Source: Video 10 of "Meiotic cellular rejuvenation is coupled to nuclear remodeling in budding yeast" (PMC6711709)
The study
The authors use time-lapse fluorescence microscopy of Saccharomyces cerevisiae (SK1 diploids) to follow what happens to age-associated nuclear damage and nuclear components when cells go through meiosis and form gametes.

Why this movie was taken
It follows one aged cell (six generations old, strain UB11821, otherwise wild type for this question) placed in sporulation medium at 30°C. Hsp104-mCherry is a chaperone that marks age-induced protein aggregates; yeGFP-Spo20(51-91) marks the gamete plasma membranes (prospore membranes). The colours are not stated for the movie; from the frames, magenta appears to be the membrane marker and green the Hsp104 marker, so the display is probably false-coloured. Single panel, wide-field, deconvolved, probably a maximum projection of a z-stack. Methods give one image every 15 min for live imaging; no clock is printed. Playback is stated as four frames per second, and the file contains many repeated frames. Scale bar 2 µm.

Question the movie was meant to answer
Where is the protein aggregate relative to the gamete plasma membranes over the course of gametogenesis, and does its signal change?

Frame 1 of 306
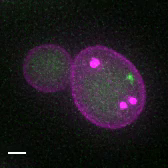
This aged diploid yeast mother is turning one cell into gametes. Meiosis divides the nucleus, and during meiosis II a new membrane, the prospore membrane, normally grows from vesicles that fuse at the cytoplasmic face of each spindle pole body. Each membrane wraps one nuclear lobe with some cytoplasm and closes to become a gamete's plasma membrane, so whatever stays outside is left in the mother's remnant. Spo20(51-91), a lipid-binding domain, reports these membranes. Hsp104, a disaggregase, binds misfolded protein and marks the aggregates an old mother accumulates. The experiment asks on which side of the new membranes the aggregate ends up, and whether it persists.

The mother appears to be at the onset of meiosis II: Spo20 still lines its plasma membrane but is also concentrated in three compact spots, one larger and two about 1 µm apart near the opposite side. These are probably prospore membranes starting at the spindle poles, with the larger spot perhaps hiding two of the expected four; the poles themselves are unlabelled. Hsp104 forms one aggregate near the mother's cortex, separate from all the spots, over a faint soluble pool. The smaller attached cell, probably a daughter, shows neither membrane spots nor an aggregate, fitting known retention of aggregates by mothers.

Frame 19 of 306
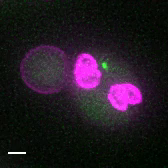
The mother's four prospore membranes have grown from compact spots into broad sacs. The larger spot next to the daughter resolved into two, supporting the earlier guess that it hid a pair; the opposite two came to overlap. Each pair then expanded to roughly 3–4 µm across, probably by continued vesicle fusion as the membranes extend around the dividing nucleus. Projection and overlap hide their openings, so closure cannot be judged.

Meanwhile, Spo20 nearly disappeared from the mother's plasma membrane while the daughter kept its rim, which argues against simple bleaching. Spo20(51-91) is known to bind phosphatidic acid, so the growing membranes probably draw the probe away from the old surface. The daughter shows no sign of making gametes.

The Hsp104 aggregate persists as one compact focus. It now lies beside the daughter-side pair, but without overlapping either pair even in projection, so it is outside the sacs, in the mother's cytoplasm. Passive displacement by the growing membranes could explain its move.

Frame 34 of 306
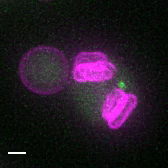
The mother's four prospore membranes have lengthened from broad sacs into tubes about 4–4.5 µm long, lying roughly side by side within each overlapping pair. Their Spo20 label now traces thinner rims around dimmer interiors, probably because the probe is spread over more membrane. This took two image steps, about 30 min at the stated interval. In other sporulating yeast, this elongated stage accompanies anaphase II, with a protein coat at the open mouth guiding extension before closure and rounding. No sac has rounded up yet, which suggests closure is still ahead, although the mouths are not resolved.

The Hsp104 aggregate moved stepwise from beside the daughter-side pair into the gap between the pairs, and now abuts one end of the opposite pair without lying inside it. It is somewhat dimmer and more ragged, which could be loosening, defocus or bleaching, so dissolution cannot be claimed. The shifting tubes may be pushing it, or it may be associating with a membrane edge; contact in projection cannot distinguish these.

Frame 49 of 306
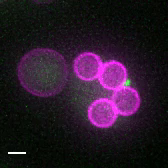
The mother's four prospore membranes have probably closed, separating four gametes from her remaining cytoplasm. The tubes first lengthened to roughly 5.5–6.5 µm, with the pair far from the daughter curving, and then all four became spheres about 3 µm across within one image step, 15 min or less at the stated interval. In other sporulating yeast, such abrupt rounding follows loss of the coat at the membrane mouth and closure, which is the cytokinesis of meiosis II. A sphere this size has about the surface area of such a tube, so reshaping need not require much new membrane. The near-synchrony suggests a shared cell-cycle signal.

The Hsp104 aggregate stayed outside and now sits in the cleft between two neighbouring gametes, only grazing their Spo20 rims, so closure apparently left it in the mother's remnant. It became compact and bright again, so the earlier dimming was not lasting dissolution and was probably defocus. Exclusion therefore precedes any clearance here.

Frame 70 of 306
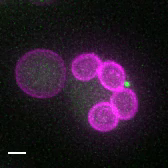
The four gametes hold their new form, and the aggregate stays shut out. Over three image steps, about 45 min at the stated interval, none returns to a tube or opens visibly, supporting the earlier inference that the prospore membranes closed. The gametes become slightly oval, most clearly the two flanking the aggregate, and perhaps a little larger. Packing inside the mother probably deforms them, since their membranes are still soft. In other sporulating yeast, closure is followed by spore wall assembly between the two membranes of each former sac, but no marker here would show it.

Hsp104 still marks one compact focus in the outer cleft between those two gametes. Its peak brightness holds while its total falls by about a fifth as it tightens, so being left outside does not quickly dissolve the aggregate. Diffuse Hsp104-channel signal remains throughout the mother, beside and over the gametes. It cannot show whether her remnant is intact: in another aged cell of this study carrying a vacuole marker, such signal survives loss of the vacuole membrane. In other work, her vacuole later ruptures and its contents digest this compartment, a plausible route to clearance.

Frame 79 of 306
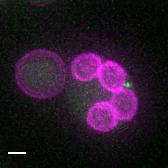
The system is essentially holding. Over what appears to be one image step, about 15 min at the stated interval, the four gametes keep their closed, rounded form and their places, and the Hsp104 aggregate stays outside them in the same outer cleft. Its lasting position suggests that it is confined there by the two gametes and the mother's cortex, or tethered, although neither can be tested here.

The aggregate looks slightly dimmer and less round, with a faint extension toward one gamete's rim. The gametes' Spo20 rims blur at the same time, so a focus shift is the simpler explanation, and the earlier dip in Hsp104 signal also recovered. Disassembly by the chaperone is therefore not shown. Diffuse Hsp104-channel signal is unchanged between the gametes, but it does not report the state of the vacuole, so whether digestion of the remnant is near cannot be read from it.

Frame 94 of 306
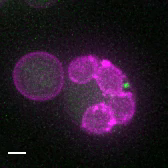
The gametes are remodelling their envelopes after closure, and the aggregate is still shut out. Over about two image steps, roughly 30 min at the stated interval, their smooth Spo20 rims become uneven, with bright patches where gametes meet and angular corners along the mother's cortex. The two flanking the aggregate flatten against each other and, with the cortex, leave a small pocket around it. The daughter keeps a smooth rim, so focus alone is unlikely to explain this.

Each closed prospore membrane leaves two layers, and in other yeast the spore wall forms between them while the outer layer stretches and is later lost. The patches and corners could be outer membrane lifting or folding, but compression by the mother's contents could also contribute.

The Hsp104 focus dims, then regains its peak brightness, but its total signal stays about a fifth below its level two to three images earlier, while the mother's diffuse signal falls by only about a tenth. Slow partial loss, bleaching and defocus cannot be separated, yet most of the aggregate remains. The diffuse Hsp104-channel signal inside the gamete arc could lie in the mother's cytoplasm or vacuole; no rupture is evident.

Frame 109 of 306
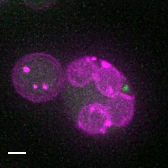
The attached daughter has now begun meiosis II, about three and a half hours behind the mother at the same stage and the stated interval. Two compact Spo20 spots appear in her within one image step. By the next they are larger and number three, two of them only about 1 µm apart, just as in the mother at the start, so the remaining single spot may hide a pair. These are probably prospore membranes starting at her spindle poles. Her plasma membrane loses Spo20 as they grow, again fitting a probe drawn to new membrane. My earlier note that she was not making gametes only meant she was late. She still has no Hsp104 focus.

In the mother, the gametes' Spo20 patches condense into discrete clumps while neighbouring rims smooth, perhaps outer membrane gathering as walls form. The aggregate stays outside, in its pocket. It briefly overlaps Spo20 signal, then becomes dimmer at its peak and broader with no change in its total, so it has spread or left focus rather than been consumed. The mother's interior shows no obvious rupture.

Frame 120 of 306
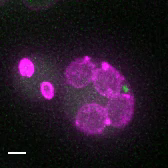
The daughter's new prospore membranes are expanding rapidly. Over two image steps, about 30 min at the stated interval, her Spo20 spots become two solid patches just over 1 µm across, then ovals about 2 µm long, one with a dim centre. Vesicle fusion is probably extending the membranes into cups around nuclear lobes. Her plasma-membrane rim fades and then disappears, again fitting the probe's move to new membrane. The close pair no longer resolves: its members may overlap, as the mother's did, or one may have failed. Some yeast make only two spores when carbon is limiting, so a final count of four is unproven.

In the mother, several smaller Spo20 patches fade while the larger clumps persist at gamete contacts and along the cortex, consistent with continued envelope remodelling. The Hsp104 aggregate brightens again, then elongates slightly in its pocket outside the gametes. Its latest dimming was therefore not lasting breakdown, and the surrounding compartment shows no obvious rupture.

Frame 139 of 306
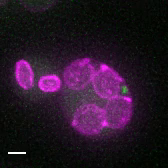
The daughter's prospore membranes are growing from compact cups into hollow sacs, repeating the mother's earlier course. Over two image steps, about 30 min at the stated interval, the outer one lengthens from about 2 to 3.3 µm and the one nearer the mother from 2 to 2.4 µm, while the latter swings round to point toward her. Their Spo20 rims sharpen around dimmer interiors, probably because the label spreads over more membrane. The swing may follow movement of the dividing nucleus, which is unlabelled. A faint inner arc in the sac nearer the mother could be an overlapping second membrane or the sac's open mouth, so whether she makes two gametes or four remains open.

In the mother, Spo20 clumps on the gametes' outer sides flatten into short streaks along her cortex, consistent with outer membrane being pressed there as envelopes mature. The Hsp104 aggregate stays compact in its pocket, with only slight shape changes, and her remnant still shows no rupture. Exclusion has thus lasted hours without clearance.

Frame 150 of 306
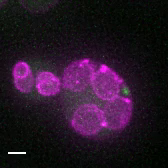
The daughter's prospore membranes are changing from single-looking sacs into rounder, overlapping compartments, probably as they approach or complete closure. Over two image steps, about 30 min at the stated interval, the outer sac resolves into a bright ring just under 2 µm wide and a dimmer lobe beyond it. The sac nearer the mother widens from a flattened oval to a rounded body about 2.6 µm across, with internal edges. Hidden second sacs in both pairs would explain this and favour four gametes over two, although a folded membrane or narrowing mouth could look similar. Rounding comes about two hours after her spots appeared, much like the mother's timing. She still shows no Hsp104 focus.

In the mother, one cortical Spo20 clump fades while those at gamete contacts persist, so envelope remodelling continues unevenly. Her Hsp104 aggregate stays in its pocket outside the gametes, slightly softer at the end but within its earlier fluctuations; neither clearance nor rupture of her remnant is evident.

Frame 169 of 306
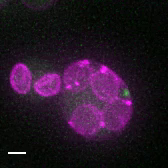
The daughter's prospore membranes are still being reshaped, so my last note's suggestion that they were closing was premature. Over two image steps, about 30 min at the stated interval, the outer ring and lobe merge in projection into an oval about 3.4 µm long, and the rounded body nearer the mother lengthens to about 2.9 µm and tilts. The ring was probably a sac seen end-on or partly overlapping its partner. Long inner edges cross both bodies, as expected if two elongated sacs lie over one another in each pair; this favours four gametes, though folds remain possible. Movement of the dividing nucleus could be turning them.

In the mother, a second Spo20 spot appears on the gamete beside the daughter, and another gamete gains a pointed, bright corner at the cortex, so envelope remodelling continues. The Hsp104 aggregate broadens and dims, then becomes compact again against the cortex, still in its pocket outside the gametes. Diffuse Hsp104-channel signal persists between the gametes, with no evident rupture or clearance.

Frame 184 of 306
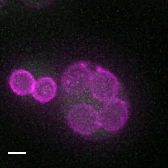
The mother's remnant has probably just broken down, and her age-induced aggregate with it. In the first image step of this interval the Hsp104 focus is compact and bright against the cortex; by the next, at most 15 min later, it is gone, more than four hours after closure. It does not appear inside any gamete. In that same step, Spo20 clumps on the gametes shrink or vanish, and the gametes lose their corners and round up, as if released from compression. Such abrupt, shared loss fits rupture of the mother's vacuole and proteolysis, known from other work, better than gradual disaggregation. The vacuole is unlabelled; sharp daughter rims argue against defocus alone, but later frames must confirm the loss.

The daughter's two sacs became smooth spheres about 2.7 µm across in one step, probably on closure. Two single rims now favour two gametes, so my leaning toward four was probably wrong, unless spheres are stacked in depth.

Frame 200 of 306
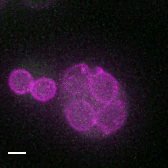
The mother's aggregate is still gone, which confirms its loss: over about two image steps, roughly 30 min at the stated interval, Hsp104 forms no focus in the old pocket, elsewhere in her remnant or inside a gamete. Earlier dips recovered at least in part within a few steps; this one has not. Her gametes rearrange inside an ascus whose outline does not shrink: those facing each other across the central gap come closer, narrowing it, while the two that flanked the aggregate separate slightly. If her vacuole has lysed, as is likely, the ascus has not yet collapsed around its spores. Diffuse Hsp104-channel signal in the gap does not weaken, so only the concentrated deposit has disappeared. Spo20 haze there rises by about a third, perhaps from probe or membrane fragments released there, or simply from crowded, out-of-focus gametes.

The gametes keep continuous outlines, but one becomes oval and another regains a pointed cortical corner, so the rounding I read as release from compression was brief.

The daughter's gametes remain two spheres with slightly dimmer rims, strengthening the case for two. Diffuse Hsp104-channel signal beside them persists, but the mother's survived the loss of her focus too, so it cannot say whether the daughter's remnant has lysed.

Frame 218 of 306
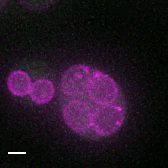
The mother's gametes are settling into a compact tetrad with no return of the aggregate. Over about three image steps, roughly 45 min at the stated interval, no Hsp104 focus forms in her remnant or in a gamete, so the loss now looks lasting. The gametes stay closely packed around a central gap filled with Spo20 haze, and the ascus keeps its size, so its contents have been rearranged rather than lost through collapse.

Their envelopes are still active: the gamete farthest from the daughter loses its pointed corner and gains two Spo20 spots along the cortex, while in the gamete beside the daughter, a spot and a curved line appear within its outline. These could be membrane folds on its surface, seen in projection, or internalised membrane; a forming gamete vacuole is possible, but no marker here identifies it. Renewed clumps mean the earlier shrinkage of Spo20 patches did not end remodelling.

The daughter's two gametes remain smooth spheres with clear rims and none of the haze that surrounds the mother's, so nothing yet suggests that her remnant has broken down.

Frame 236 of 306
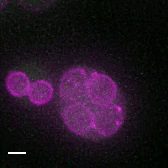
The mother's gametes are still sorting membrane after losing the aggregate, now more quietly. Over two image steps, about 30 min at the stated interval, the Spo20 spot and curved line within the gamete beside the daughter shrink to one faint spot, then to two small puncta. So brief a structure fits a membrane fold flattening or internalised membrane being broken up, and gives little support to the stable gamete vacuole I raised earlier, although a focus change could contribute. A clump between the two gametes farther along the mother tightens and brightens, then partly fades, while the paired cortical spots on one of them persist.

Spo20 rims stand out less from the haze within and between these gametes, whereas the daughter's gametes keep clear rims. The mother's probe may be leaving their membranes as the envelopes mature, but overlap of crowded gametes could also blur them.

No Hsp104 focus returns in any gamete or in the remnant. The daughter's gametes show no haze around their rims like the mother's, so breakdown of her remnant is not evident; her persistent diffuse Hsp104-channel signal would not reveal it either way.

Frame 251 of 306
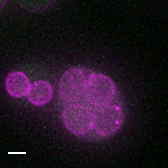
The mother's gametes are in a slow maturation phase, with no return of the aggregate. Over two image steps, about 30 min at the stated interval, Hsp104 forms no focus in any gamete or in her remnant, so nothing suggests that the lost aggregate had only dispersed and is re-forming.

The remaining Spo20 patches behave differently by place. The paired cortical spots on the gamete farthest from the daughter tighten into two compact dots that keep their positions, as expected of membrane remnants fixed to the envelope rather than free vesicles. The signal where that gamete meets its neighbour first sharpens, then softens, and the patch between the other pair at the cortex becomes a diffuse streak. Outer membrane left by wall formation could explain these, but the wall is unmarked. Faint internal signal in the gamete beside the daughter shifts without a stable structure.

The daughter's two gametes remain spheres with clear rims. Weak Hsp104-channel signal still lies beside them but is not a test of lysis; their clear, haze-free rims give no sign of it.

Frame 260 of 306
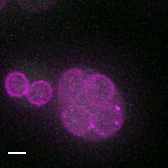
The mother's gametes are essentially holding in late maturation. Over what appears to be one image step, about 15 min at the stated interval, all four stay packed in the same arrangement. No Hsp104 focus returns in them or in the remnant, so the aggregate's loss still looks permanent.

The Spo20 clump at the contact between the two gametes farther along the mother spreads into a small wedge filling their outer cleft, as soft membrane debris squeezed between two firmer envelopes might do. The paired cortical dots on one of them stay in place, again favouring attachment to the envelope. The contact patch between the other two gametes softens into the haze. Faint Spo20 haze also fills the cortical clefts between gametes, so the remnant, which has kept nearly its full size, probably still holds some released probe or membrane, although out-of-focus light would add to this.

The daughter's two gametes remain spherical with clear rims, and nothing visible suggests breakdown of her remnant.

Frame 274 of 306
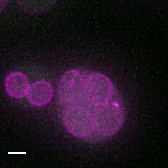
The mother's gametes are losing their last Spo20 membrane clumps, while the aggregate stays gone. Over two image steps, about 30 min at the stated interval, the wedge between the two gametes farther along the mother thins to a faint line, then blends into the haze. Of the paired cortical dots on one of them, both persist through the first step. By the second, one is gone and the other is a single elongated dot in the cleft with the neighbouring gamete. My view that both were firmly fixed to the envelope was therefore too strong: one may have been broken down, merged with the other or left the focal range. Residual outer membrane being cleared would fit.

In the gamete beside the daughter, a small internal Spo20 loop returns and persists, so a membrane fold or internal compartment remains possible.

No Hsp104 focus appears in the gametes or remnant. The daughter's two gametes are unchanged, with weak Hsp104-channel signal still beside them.

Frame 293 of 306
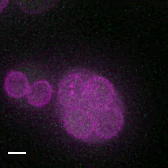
The mother's gametes have cleared the last bright Spo20 clump from their surface, and the aggregate has not come back. This interval spans about three image steps, roughly 45 min at the stated interval. The elongated dot in the cleft between the two gametes farther along the mother disappears in the first step and stays gone, so final breakdown of leftover outer membrane is more likely than a focus change. The softer cap on the gamete beside the daughter lasts longer, shifts toward its neighbour, then fades.

Inside that gamete's outline, the Spo20 loop becomes a short bar, then a spot, then two puncta. Such reshaping weakens my suggestion of a persistent compartment and fits a membrane fold or internalised fragments.

The mother's gamete rims blend further into the haze, while the daughter's two spheres keep continuous, slightly dimmer rims, so bleaching may contribute. No lasting Hsp104 focus forms in any gamete or in the remnant. The daughter's gametes still lie in a haze-free remnant, so its lysis is not shown; weak Hsp104-channel signal there cannot settle the matter.

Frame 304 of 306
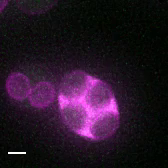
The mother's ascus has abruptly contracted. In one image step, 15 min or less at the stated interval, its outline loses roughly a fifth of its area, and Spo20-channel and Hsp104-channel signals rise together in the spaces between her four gametes and out to the cortex. The gametes become dark, smaller-looking bodies with wider gaps. The gaps nearly double in brightness, but each channel's total over the ascus rises by only about a fifth. Much of the change is therefore probably existing material concentrated around shrinking gametes, with a smaller real gain. The shared boundary implies that her outer wall still encloses them. Only this one image shows the new state, so its duration is unknown.

Because both channels rise alike, acid-dimmed GFP regaining brightness cannot explain it alone, since mCherry resists acid (PMC11864615). Late autofluorescence or death of the ascus is possible. Another aged cell of this strain makes the same change nearly four hours after its Spo20 clumps vanish, so it may be a regular late step; compaction of the ascus is known in sporulation (PMC10890087). The daughter's gametes only blur, so a focus shift alone cannot explain it.

No Hsp104 focus appears anywhere. This comes about four hours after the aggregate vanished, so it cannot have caused the loss, and nothing suggests that the gametes inherited the aggregate.

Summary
During meiosis II, the aged mother built a prospore membrane around each nuclear lobe, so material left outside stayed in her remnant. Times assume 15 min per image, counted from the first frame. At 0 h, Spo20 marked compact membrane starts and Hsp104 a single aggregate at the cortex. The membranes became sacs, then tubes, and all four rounded at about 1.5 h, probably on closure. The aggregate remained outside, in a cleft between two gametes, while Spo20 patches came and went on their surfaces. At about 6 h the Hsp104 focus vanished within one image step as the gametes briefly rounded and the mother's Spo20 signal dipped. Vacuolar rupture and proteolysis probably explain this: in another aged cell of the study, the focus disappears by the image in which the vacuole membrane is lost. The gametes then packed closer in an ascus that kept its size. The attached daughter began meiosis II at about 3.3 h and ended with two visible gametes. At 10 h, in the last image, the ascus contracted and both channels brightened between the mother's gametes, about four hours after the aggregate vanished.

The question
The movie clearly shows, for this cell, that the aggregate stays outside the gamete plasma membranes and later disappears. Its Hsp104 focus is separate from the nascent membranes in frame 1 and lies outside the closed gametes in frames 79 and 150. It is lost between frames 169 and 184 and remains absent in frames 236 and 304. Exclusion thus precedes loss by about 4.5 h. The focus total fell by about 40% between closure and 3.5 h, partly from bleaching or focus, then held or rose slightly until the sudden loss.

The mechanism is answered only partly. No vacuole marker shows lysis in this cell, diffuse Hsp104-channel signal persists through the loss, and disappearance of the Hsp104-mCherry focus does not prove that the misfolded protein was destroyed. Brief contacts with membrane edges are unresolved in projection, and this is one cell.

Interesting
The late change in the mother's ascus is certain, its cause is not. Its area fell by roughly a fifth and the Spo20-channel and Hsp104-channel totals each rose by about a fifth, so concentration of existing material around shrinking gametes is likely, and recovery of acid-dimmed GFP alone is not enough. A second aged cell of this strain does the same and holds it for at least 45 min, which suggests a regular late step, though death of the ascus is possible. A viability dye, a pH sensor and an untagged control for autofluorescence would separate these.

The daughter started about three and a half hours behind the mother, took roughly 2.5 h to form rounded gametes and shows two rather than four. She first made at least three Spo20 spots, so limiting the number of spindle poles that start membranes, as carbon depletion can, would not by itself give two. Some membranes may have failed or merged, or two gametes may be hidden in depth. I am moderately confident in two. Full z-stacks with histone and spindle-pole markers, at varied acetate levels, would test this.

Spo20 patches appeared on the mother's gametes after closure, concentrated at contacts and corners, and were mostly cleared by about 9.5 h. They could be outer prospore membrane folding and breaking down as walls form; I am moderately confident that this is envelope remodelling. Spore-wall dyes, electron microscopy and mutants blocked in wall assembly could test it.

